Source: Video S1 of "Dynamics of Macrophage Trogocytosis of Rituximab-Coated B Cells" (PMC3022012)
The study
The authors use live microscopy and flow cytometry to study trogocytosis, the removal of antibody and antigen from the surface of a coated cell by another cell. The takers are RAW264.7 mouse macrophages; the targets are Ramos cells, a human Burkitt's B lymphoma line, coated with rituximab, an antibody against the surface protein CD20.

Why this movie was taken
It is part of the basic description of the coated target cells themselves. It shows a live Ramos cell with no drug treatment mentioned. Green is rituximab labelled with Alexa Fluor 488, bound to the cell; it is overlaid on a grey transmitted-light image. Single panel. Images were taken every 30 s for about 30 min (60 frames), with no printed clock. The red scale bar is 10 µm. Live imaging in the study was done on cover glass on a 37°C stage. The paper does not say whether this cover glass carried macrophages or had only been pre-incubated with their medium; none is evident in the first and last frames.

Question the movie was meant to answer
How do the shape of a coated B cell and the distribution of rituximab on its surface behave over time, and are the two related?

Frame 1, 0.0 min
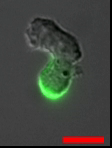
The system is a single Ramos B cell whose surface CD20 carries fluorescent rituximab, so the signal reports where antibody-bound CD20 sits. CD20 spans the membrane, and rituximab has two binding arms, so it can link CD20 molecules into clusters. In other work, rituximab moves CD20 into cholesterol-rich membrane (PMC2270297). In T cells, several uropod-associated proteins gather in a cap at the rear; that capping needs actin but largely survives myosin II inhibition, whereas the contracted rear itself needs myosin (PMC3131241). Shape and cap can therefore have partly separate causes. The movie asks whether the antibody's distribution follows the cell's changing shape, which matters because a macrophage would meet antibody concentrated in one place.

The cell is already strongly polarized and capped. It is bent and elongated, about 20 µm from end to end, and a waist separates a broad, irregular lobe from a smooth, rounded one. Rituximab forms a dense crescent around the tip of the rounded lobe, fades toward the waist and is nearly undetectable on the other lobe. The fainter, grainy signal over the rounded lobe probably comes from antibody on its upper and lower surfaces, though some could be internalized. The capped lobe is probably the uropod and the irregular lobe the front, but one frame cannot show the direction of movement, or whether the cap formed before or after the waist.

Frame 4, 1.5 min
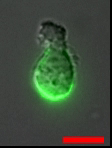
The B cell is shifting its contents into the capped lobe. Over 90 s the uncapped lobe shortens to a small, ruffled knob, while the capped lobe widens from about 8 to 10 µm and the bent cell straightens into a pear. The waist moves about 3 µm away from the cap, and a dark granule travels from beside the waist toward the cap, so cytoplasm is probably being squeezed that way. Actomyosin contraction around the uncapped lobe could drive this, as could loss of its protrusions; neither is labelled.

The rituximab cap stays at the same pole and stretches into a broader crescent as that end widens. Fainter antibody still reaches only to the waist, so its limit follows the constriction, which suggests that shape and distribution are linked. The capped pole hardly advances or retracts. A contractile uropod would be expected to empty forward, so the swelling here weakens the simple front-and-rear reading, although a temporary front collapse would also fit.

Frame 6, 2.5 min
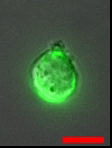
The B cell has nearly finished drawing its uncapped lobe into the capped body. In 60 s that lobe shrinks from about 6 µm long to a ruffled stub of roughly 2 µm, while the body rounds up to nearly 11 µm wide. The waist narrows but barely shifts, so cytoplasm is probably emptying through a nearly stationary neck rather than being overtaken by a travelling constriction. Contraction of the lobe's cortex, or its collapse under membrane tension, could drive this.

Rituximab now has a second concentration, a compact patch just on the body side of the neck, faint at 2.0 min and strong by 2.5 min. The narrowing neck may be gathering antibody-linked CD20 through cortical flow, or membrane may simply be folding there. The brighter haze over the body could partly be a focus change, but that would not explain so local a patch. The main cap stays at the opposite pole, so antibody is enriched at two sites, including the constriction, which a single rearward sweep would not predict.

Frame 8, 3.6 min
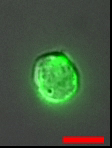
The B cell has finished absorbing its uncapped lobe and is now nearly round, about 11 by 12 µm. The ruffled stub shrinks by 3.1 min and is gone by 3.6 min, leaving a flattened shoulder where the neck was.

The second rituximab patch outlasts the neck and grows, from roughly 3 to 4.5 µm across, while the original cap thins and dims. A fold at the constriction is therefore a less complete explanation. The absorbed lobe carried little visible antibody, so the added signal probably came from CD20 already on the body, perhaps drawn in by cortical contraction persisting at the old neck. Focus or cell rotation could also alter the balance, and neither transfer nor internalization is resolved.

Meanwhile an antibody-poor flank bulges beside the patch, and a shallow notch marks its border with the old cap. Weaker cortex there might be yielding to pressure, possibly starting a new lobe on a different axis.

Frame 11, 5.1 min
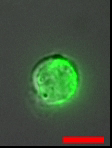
The B cell appears to be reversing its polarity: it pushes out a thin membrane sheet at the edge of the old rituximab cap, while antibody builds up on the far side. Wisps appear there at 4.1 min and fan out to roughly 3–4 µm by 5.1 min. A faint, irregular sheet suggests an actin-driven lamella rather than a smooth, pressure-driven bleb, though actin is not labelled.

The old cap fades most beside the sheet, leaving a thin rim. The second patch persists, and the adjoining flank brightens sharply after 4.6 min, forming a nearly continuous antibody-rich arc opposite the protrusion. Cortical flow away from the new front could carry linked CD20 this way. In-plane rotation fits poorly because the patch barely moves, but rolling or focus shifts could contribute.

My suggestion that the bulging flank might start a new lobe now looks wrong: the protrusion emerges below the notch, at the former cap.

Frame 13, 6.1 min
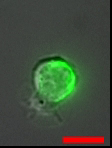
The B cell is committing to its new polarity: the thin sheet has become a real front lobe, and cytoplasm is entering it. The sheet spreads first, reaching about 6 µm beyond the body by 6.1 min and carrying short, dark spikes or folds. The dark granule barely moves until 5.6 min, then travels about 1.5 µm out of the body into the thickening lobe base. The body meanwhile shrinks by roughly 1 µm across. This order suggests that actin-driven spreading opened the way and that contraction of the body then pushed contents forward, although neither actin nor myosin is labelled.

The lobe carries almost no visible rituximab. The remaining rim of the original cap pulls back from the lobe base, and the broad second patch flattens into a crisper, continuous crescent on the far side. Rearward cortical flow carrying antibody-linked CD20 fits both changes and strengthens the polarity-reversal reading, though a focus shift may add to the sharpening.

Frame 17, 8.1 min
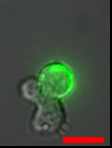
The B cell is now pumping its contents out of the rituximab-capped body into the new front. The body shrinks from about 10–11 to 8.5 µm across, losing roughly half its volume if near-spherical. The thin sheet fills into a thick lobe nearly 9 µm long, and the granule rides about 6 µm forward with it. The sheet also spreads along the antibody-poor flank from 6.6 min; by 8.1 min that extension has rounded into a smooth second lobe, so pressure is probably inflating membrane that actin first extended. Spikes persist only at the main lobe's leading corner.

Both lobes remain almost free of visible rituximab, and the crescent ends sharply at the neck. CD20 clusters are probably held in the contracting cortex behind it, while a small patch brightens on the flank beside the second lobe. The capped end now empties forward as a uropod should, which favours a temporary front collapse as the explanation for its earlier swelling. Its far edge advances only 1–1.5 µm, so the cell is mostly reshaping, not yet travelling.

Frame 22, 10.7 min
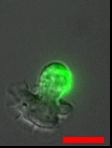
The B cell has turned from filling its front to spreading it, while the rituximab-capped body stays put as a rounded rear. Its smooth side lobe crumples by 8.6 min and is nearly gone by 9.2 min, supporting its reading as a transient, pressure-inflated bulge. As it goes, the main front flattens into a ruffled fan about 16 µm wide, up from roughly 8 µm, with spikes around its margin. Actin polymerization is probably spreading this sheet over the glass.

The granule swings about 7 µm toward the collapsed lobe's side, so cytoplasm is probably redistributing sideways. The body stays near 8 µm wide and its far edge hardly moves: emptying has stalled, and the spreading front is not yet pulling the rear along.

Rituximab stays behind the neck despite the front's expansion. Its crescent thickens along one flank and tapers into a thin strand at the neck, suggesting that antibody-linked CD20 is held in tensioned cortex there. Signal over the body grows patchier; clustering, folding, internalization or focus could explain that.

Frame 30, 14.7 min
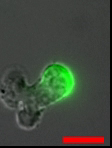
The B cell has split its broad front into two competing lobes and brought its long axis into line with the rituximab cap. The fan's spikes and ruffles fade from about 12.7 min, and by 14.2 min a cleft separates the lobes. The granule moves about 7 µm, mostly after 12.7 min, into the side lobe, which fills and rounds while the other narrows. Flow probably favours that lobe; limited actin or membrane tension could drive such competition, but neither is measured.

The body first tightens from about 8 to 7 µm, then returns to 8 µm as the neck widens into a tapering trunk. Emptying has therefore paused or reversed, and the rear is still not advancing.

Rituximab stays almost fixed on the body's outer side: the front swings until the crescent lies opposite it, so alignment comes mainly from front reorientation. Antibody fades within a few micrometres along the trunk, and the pale line farther along one trunk flank is mostly refraction, so the widened trunk is not drawing the cap forward. Both lobes remain nearly antibody-free. The wide neck shows that a tight constriction is not needed to keep the cap rearward.

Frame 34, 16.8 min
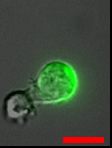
The B cell's front is collapsing for a second time, sending much of its cytoplasm back into the rituximab-capped body. The narrower lobe shrinks to a small knob by 15.3 min and is gone by 15.8 min, so the fuller lobe outlasts it. That survivor then swings about 4 µm toward the vacated site and rounds into a compact knob roughly 7 µm wide. Its sharply increased optical contrast suggests that it has thickened or lifted off the glass. Spiky tags left at the neck could be retracting membrane or remnants of adhesions. Cortical contraction or lost actin support in the front could drive this.

The body swells from about 8 to 9.5–10 µm, and its capped edge shifts nearly 1 µm away from the front. This repeats the early swelling, so the cell seems to pump contents both ways rather than migrate.

Rituximab keeps its pole through the reversal; the crescent thins, probably as the surface stretches. The re-narrowing neck has no strong second patch this time, so constriction alone does not reliably gather antibody.

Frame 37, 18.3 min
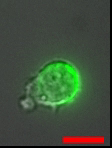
The B cell is nearly finished with its second front collapse, pouring the knob's contents back into the rituximab-capped body. The knob shrinks steadily from about 7 to 4 µm and is drawn roughly 2 µm toward the body, which swells to about 10.5–11 µm. The neck broadens into a short, wrinkled cone that merges with the body. Unlike the first collapse, which emptied through a narrow, nearly stationary neck, the body seems to be engulfing the base of the front, probably because cortical tension favours a single rounded compartment.

A refractile, round vesicle about 1 µm wide appears just inside the body by 17.8 min. It may have been carried in from the knob, where a similar bright spot lay at 17.3 min, or may have come into focus.

Rituximab stays on the same pole, spreading slightly along one flank as the surface expands, with no patch at the neck. A small spike emerges from the opposite flank, near the cap's edge; it could be a new protrusion or a retraction fibre.

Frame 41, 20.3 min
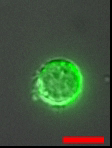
The B cell has completed its second front collapse and is again a single, nearly round compartment about 10.5–11 µm across. The knob shrinks to a tag of roughly 1 µm while the wrinkled cone flattens into the body, mostly by 19.8 min. Rounding reduces the surface needed to enclose the contents, so the fringe of small tags and wisps left at the old front is probably excess membrane held in folds or retraction fibres. The flank spike shortens and disappears by 19.8 min, so it did not become a new lobe. The vesicle stays just inside the old front.

Rituximab remains densest at its original pole for this cycle, but its crescent now extends farther along one flank, and a paler edge brightens at the former neck by 20.3 min. Antibody-linked CD20 may be spreading or gathering there as polarity relaxes. However, the pale rim is partly refraction in the transmitted-light overlay, so it is weaker evidence than the patch in the first collapse. The main cap's persistence shows that an elongated shape is not needed to keep it, at least briefly.

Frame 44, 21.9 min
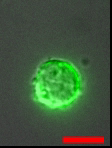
The rounded B cell is redistributing its rituximab even though its overall shape barely changes. Antibody thickens at the former neck: edge signal there rises by about a quarter, and the glow just outside it by more, so refraction alone is a poor explanation and my caution about the pale edge at 20.3 min can be relaxed. The crescent at the original capped pole narrows slightly by 21.9 min but remains the densest region. The cell is therefore gaining a second antibody-rich site before losing the first. Cortical flow toward the old front could be carrying linked CD20. The whole cell also appears nearly a fifth brighter, so a focus change may add to the gain. The vesicle stays nearly fixed beside the former neck, arguing against in-plane rotation, though rolling could contribute.

Antibody also gathered near the old neck during the first collapse, shortly before polarity reversed. The cell may be repeating that cycle, but no clear new front has formed. The leftover tags shorten, probably as folded membrane is drawn in, while the flank between neck and cap bulges slightly and roughens by 21.9 min, perhaps from local cortical contraction. Antibody can therefore move without cell elongation.

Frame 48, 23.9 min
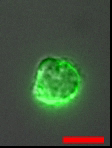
The B cell is continuing the polarity switch suggested in the last note, and now the shape follows. Rituximab drains from the original capped pole: edge signal there drops by about a third and the crescent thins to a narrow rim, fastest from 22.4 to 23.4 min. The adjoining flank does not brighten measurably, but it keeps its antibody while the old pole loses it, so the balance tips toward the flank. The glow beside the former neck peaks at about 23.4 min, then falls. The flank also flattens into a band and retracts almost 1 µm, and the former-neck side straightens, leaving a blunt corner where the two meet. Contractile cortex holding antibody-linked CD20 could produce both the retention and the flattening.

Opposite that band, the antibody-poor flank swells into a smooth dome about 4–5 µm wide, set off from the old cap by a notch from 23.4 min. Pressure is probably pushing out weaker cortex. The same bulge and notch at 3.6 min did not become the front, so this may not either. Faint wisps beyond the thinning cap rim at 23.9 min resemble those before the first reversal, though the optical halo there makes them uncertain. The vesicle is no longer distinct, so it cannot help exclude rotation.

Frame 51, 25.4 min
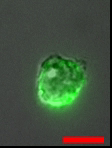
The B cell is starting to build a second reversed front: the wisps I doubted at 23.9 min thicken into dark ruffles about 1.5–2 µm beyond the old cap by 24.9 min. A ruffled edge also forms along the antibody-poor dome, softening the notch between them. Actin-driven extension is the likely cause, and the ruffles make the halo explanation less convincing.

Behind them, the original cap's continuous rim breaks into faint spots, while rituximab thickens on the opposite flank and toward the part of that flank nearer the old cap. The former-neck side thins and moves in by about 1 µm, and the blunt corner rounds off. The former neck was therefore only a temporary gathering site; flow away from both protruding regions could be focusing linked CD20 between them. The dome does not turn with the crescent, arguing against in-plane rotation, though rolling remains possible.

A refractile body about 2 µm wide sharpens beneath the dome, perhaps a vacuole or the earlier vesicle coming into focus.

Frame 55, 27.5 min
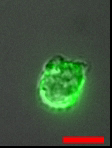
The B cell is holding antibody at its new rear, but its new front stays small and the difference between the two is starting to fade. Rituximab is densest on the flank between the capped pole and the front's spiky corner, and this band lengthens along that flank toward the corner. Antibody-linked CD20 is probably held in cortex there. The opposite arm of the apparent U, beside the former neck, gains no measurable antibody: its smooth, sharpening edge is mostly refraction, so the former neck has not become a gathering site again.

The ruffles gather into a nearly straight front edge ending in a spiky corner, but gain only about 0.5–1 µm. During the first reversal, the sheet spread several micrometres in a similar time, so actin-driven extension may be weaker here. The dome narrows into a dark-edged knob, and the refractile body beneath it flattens, perhaps through compression, although refocusing could look similar.

Antibody behind the front increases by about a third, faster than the general brightening of the cell, and reaches about three-quarters of the cap's displayed level. The small front is therefore failing to stay clear of antibody, unlike the first one. The cell remains compact, about 11 by 12 µm.

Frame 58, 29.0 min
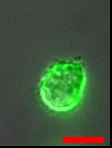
The B cell's second reversed front is stalling: the cell pulls in its protrusions instead of pushing cytoplasm into a new lobe, while antibody spreads back along its edge. The knob left from the dome flattens by 28.0 min and is gone by 28.5 min, so it was another short-lived bulge. The refractile body beneath it breaks up or leaves focus. The straight ruffled edge shrinks to a thin fringe, with one dark tag about 1 µm beyond it at 29.0 min, either a new tip or a retraction remnant. Weak actin support or renewed cortical tension could explain this.

The capped pole moves almost 1 µm away from the front, so contents are probably pressing rearward as in the earlier collapses. Rituximab now lines nearly the whole cell edge, including the former front and the flank where the dome lay. It remains densest along one flank of the rear, but edge signal near the front approaches the cap's level. A general brightening and saturation at the cap exaggerate this evening-out, yet antibody clearly no longer avoids the front. Linked CD20 may be spreading, or flowing back over the surface, as polarity relaxes. My "second reversed front" therefore looks, so far, like an incomplete reversal: antibody switched poles, but no elongated front followed.

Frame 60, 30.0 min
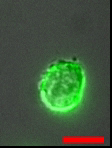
The B cell ends the movie still compact, with its incomplete reversal neither advancing nor undone. The dark tag ahead of the old front shrinks from about 1.5 to 1 µm and draws slightly closer, so it now looks more like a retraction remnant than a new tip. The fringe thins and the neighbouring corner rounds off, probably as excess membrane is pulled in. A small pale bulge grows on the flank beside the former neck, although antibody lines the cell edge there, so this bulge does not mark an antibody-free patch of cortex.

Rituximab stays densest along one flank of the rear and continues, patchily, around most of the edge, little changed since 29.0 min. The abrupt end of the pale arc near the bulge is mostly a transmitted-light edge, not a boundary of the antibody.

Over 30 min, shape and antibody distribution are therefore linked, but loosely: extended fronts stay nearly antibody-free, yet the cap outlasts rounding, can change poles without elongation and partly evens out when the cell stays compact. Actin-dependent flow carrying linked CD20 fits best, but this is one cell, and neither actin nor myosin is labelled.

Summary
Rituximab marks CD20 on this single Ramos B cell. The antibody-rich surface behaves as a rear, while fronts extend from antibody-poor membrane. At 0.0 min the cell is elongated and capped at one end. By 3.6 min it has drawn in its uncapped lobe and nearly rounded up, as antibody gathers near the former neck. A thin sheet then spreads beside the fading old cap (4.1–5.1 min), reversing polarity. The capped body empties into this front by 8.1 min; the front fans out (10.7 min), splits into two lobes (14.7 min), then collapses back into the body (15–20 min). Antibody builds up near the former neck (20–22 min), drains from the old pole (22–25 min) and ends densest near its original side, but the new ruffles stall. By 29.0 min antibody has spread back along most of the edge of the compact cell.

Actin probably extends the sheets and carries linked CD20 rearward, while actomyosin contraction probably moves cytoplasm. Neither protein is labelled. The capped body ends only about 2–3 µm from its starting place, so this is repeated reshaping with little net migration.

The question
The movie answers partly. It clearly shows that both shape and rituximab distribution are dynamic, and that they are linked when the cell is elongated: extended fronts are nearly antibody-free and the cap lies on the opposite body (0.0, 8.1, 10.7 and 16.8 min). In another movie of the study (Video S2), a Ramos cell crawls about 50 µm in 12 min with its antibody-poor lobe leading and its cap behind, supporting the front-and-rear reading, while several neighbours stay round with more even antibody. The link is loose here: the cap persists on the rounded cell at 20.3 min, then changes poles by about 24–25 min with only modest shape change and no elongated front. In other work, T-cell caps also persist when myosin inhibition rounds the cells, and small ruffles lie opposite the cap (PMC3131241); some spherical leukaemic B cells have polarized surface proteins (PMC7010256).

One cell in a single focal view cannot establish cause, exclude rolling or separate surface from internalized antibody. Total displayed antibody signal varies about fourfold, mostly rising as the cell rounds, and dense regions saturate, so only large changes in distribution are secure. Without an uncoated control, it cannot show whether rituximab induces the polarity.

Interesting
1. Antibody gathers near the former neck around each collapse (2.5–3.6 and 20.3–21.9 min), before protrusion near the old cap. Cortex left there might seed the next rear. Confidence is low to moderate: two episodes, the second incomplete. Myosin and actin reporters, with local myosin inhibition, would test it.

2. Cytoplasm shuttles between body and front while the capped end barely moves. Weak front adhesion or a tethered rear could prevent net travel. The shuttling is clear; its cause is a guess. Traction or interference-reflection imaging, on surfaces of different adhesiveness, could distinguish these.

3. Antibody stays excluded from the large, filled front (8–17 min) but returns toward the front that stalls (25.4–29.0 min). A sustained front may be needed to keep linked CD20 rearward. Confidence is moderate for the pattern, low for the cause. Blocking actin assembly in capped cells, and comparing intact rituximab with one-armed Fab, would test whether the cap needs a working front, crosslinking or both.

4. Smooth bulges form on antibody-poor flanks (3.6, 8.1 and 23.9 min), some bordering the cap. Linked CD20 might mark, or help create, stiffer cortex, although the last small bulge (30.0 min) arises where antibody lines the edge. Three-dimensional imaging with an actin reporter would test this.

